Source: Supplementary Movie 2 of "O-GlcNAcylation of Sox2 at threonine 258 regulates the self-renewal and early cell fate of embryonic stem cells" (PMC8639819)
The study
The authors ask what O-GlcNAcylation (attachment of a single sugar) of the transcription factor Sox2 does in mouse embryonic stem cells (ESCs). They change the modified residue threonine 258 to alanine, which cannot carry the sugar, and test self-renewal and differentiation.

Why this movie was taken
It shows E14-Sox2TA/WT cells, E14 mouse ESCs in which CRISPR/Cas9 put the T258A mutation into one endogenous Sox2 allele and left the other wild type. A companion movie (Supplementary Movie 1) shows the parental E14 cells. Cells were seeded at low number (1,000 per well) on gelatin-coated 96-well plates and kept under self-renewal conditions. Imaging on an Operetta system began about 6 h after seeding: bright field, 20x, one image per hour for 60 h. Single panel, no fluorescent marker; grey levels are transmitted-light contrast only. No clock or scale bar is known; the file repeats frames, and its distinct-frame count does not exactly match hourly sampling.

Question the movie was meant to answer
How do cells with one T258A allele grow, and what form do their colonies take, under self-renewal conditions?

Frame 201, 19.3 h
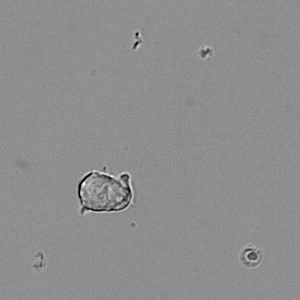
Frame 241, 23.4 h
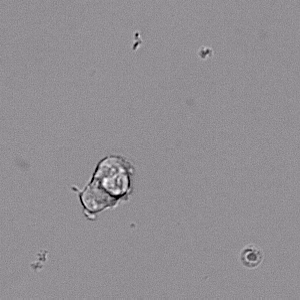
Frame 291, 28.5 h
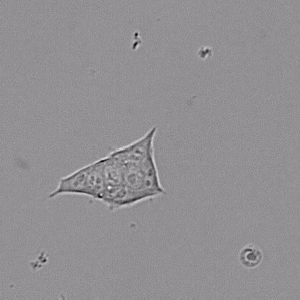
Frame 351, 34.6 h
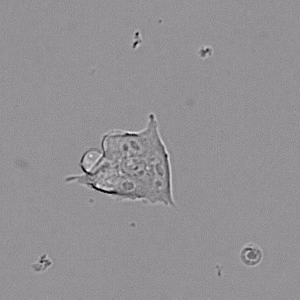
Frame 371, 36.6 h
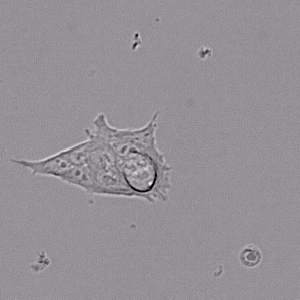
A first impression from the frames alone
The cluster switches as a unit, within about two hours, from rounded blebbing mass to spread sheet. For more than 25 h the cluster rounds, blebs and loses its grip. Between about 25.6 and 27.4 h it becomes an angular sheet anchored at pointed tips, with nuclei in one plane. Later recoils are local; no sampled frame shows the whole colony rounding again. The step is too fast for growth. Inference: several cells cross a threshold together, in adhesion, membrane tension or deposited matrix. That the parental E14 founder spread and then reversed (earlier notes) suggests stabilisation of the spread state, rather than spreading itself, may differ.

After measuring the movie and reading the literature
A clump of stem cells flattens and stays flat
In one filmed mutant mouse stem-cell colony a rounded, bubbling clump flattened over about two to three hours and stayed flat, while the one filmed unmutated colony flattened just as abruptly but later rounded up again.

What cannot be tested comes first. There is one mutant and one parental colony, hourly images and no marker. Cause, mechanism and any effect of the Sox2 mutation are untested.

In the one mutant colony the change is real. For about 25 h it is a rounded, blebbing cluster. Contrast inside the colony, high in thick cells and low in flat ones, then falls from 47 to 29 between images 24 and 27, the steepest fall in the movie. Fixed debris shows no such step. The area gain is less special: a later rise is larger. Thinning also goes on to image 33, so about two hours describes the fast part only.

Whether the cluster switches as a unit is open. By eye an edge cell flattens first and the left half lags. Measuring the halves gives only weak support, and at image 25 the difference has the wrong sign; both halves make their main drop in the same hourly interval. Any lag is about one image or less.

The flat state then lasts. The thick fraction stays at or below 0.35 after image 29. Local rounding appears in four episodes; the three that can be followed all end flat.

The parental colony flattens just as abruptly at images 18-21, as about two cells, so abrupt flattening is seen in 2 of 2 colonies and is not specific to the mutant. From image 29, when two round bodies appear, it thickens, re-elongates briefly at 31-33, then becomes a dome. The reader's idea that persistence, not spreading, differs fits these two colonies. Cell number and the mutant clone's history in 2i differ as well, and Fig 2e, read by eye, gives about 16% partly differentiated colonies in parental and 47% in mutant cells, so either form can occur in either line.

The paper reports dome against flat. Its stills bracket the mutant step and miss the parental flat interval. It plots no timing or reversal. The nearest opened paper, PMC7875115, already shows blebbing, then spreading, with falling membrane tension as mouse ES cells leave naive pluripotency on gelatin. What remains is a timed example in a cohesive clone in LIF, and a parental colony that flattens and then domes. That mechanism is inferred here.

I score this as a known kind of behaviour with one lead: follow many mutant and parental colonies of matched cell number and culture history, and ask whether the flat state survives later divisions.

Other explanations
1. Edge-first front against a shared threshold. For a front: eye order at k=25-27. Against: halves test weak and in the wrong direction at k=25; both halves drop in the same interval. Undecided at hourly sampling; shared threshold in several cells about 35%.
2. T258A stabilises the flat state. For: 3 of 3 local rounding episodes in the mutant end flat; the 1 of 1 parental rounding does not. Against: 1 colony per genotype; about 16% of parental and 47% of mutant colonies are (partly) differentiated (values read from Fig 2e), so either form occurs in either line; mutant clone was kept in 2i and used 1-10 passages after removal, with no such statement found for parental E14. About 20% as the cause of this difference.
3. Cell number: parental spread at about 2 cells, mutant at about 6-8, so one dividing cell perturbs less of the sheet. For: parental rounding starts with two round bodies at k=29. Against: parental colony partly re-elongated with tips at k=31-33 before contracting, though it stayed thick (0.81-0.89), so division alone does not explain the reversal. About 25%.
4. Matrix deposited by the cells crosses a threshold: untestable; parental loss of already occupied ground is mildly against. About 10%.
5. Focus, drift or growth artefact: debris check against. <3%.
Rivals 2-4 are not exclusive of the best explanation.

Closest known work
Nearest: PMC7875115 (opened): mouse ES cells on gelatin go from round through intense blebbing to spread on leaving naive pluripotency, membrane tension falls, shapes mixed at 24 h. Same: substrate, shape sequence. Differs: 2i+L withdrawal. Left as new: the step timed in one cohesive LIF-cultured mutant clone, and a parental colony that flattens and then domes (1 of 1); no such reversal in the passages read.
PMC3898852 (opened): E14 on gelatin, LIF loss raises adhesion and spreading, which regulates differentiation; endpoints.
PMC7594744 (opened): exit generally follows division and sisters exit at correlated times; could make related cells change together; REX1-GFP, not shape.
PMC8639819 (source, opened): dome versus flat outcome.
PMC8807836 (abstract only): Lima1 suppresses blebbing in ES cells.
PMC12442610 (abstract only): wetting-like spreading of tumour spheroids.

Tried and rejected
First segmentation gave oversized masks in the main movie; replaced, halo still present. Area alone rejected as the test: a later rise is larger. Left/right halves test of edge-first spreading gave only weak support, so my earlier statement that spreading starts at one edge was narrowed. 'Parental colony never re-spread' was narrowed: it re-elongated at k=31-33 before doming. 'Spreading follows division' (bright round body at main k=24, parental k=18) not claimed: the mutant has contrast peaks at k=4, 7, 11, 15 without spreading. Focus and drift rejected. Nuclear counts not measured. Searches for reversible ES colony flattening in serum/LIF gave no direct match.

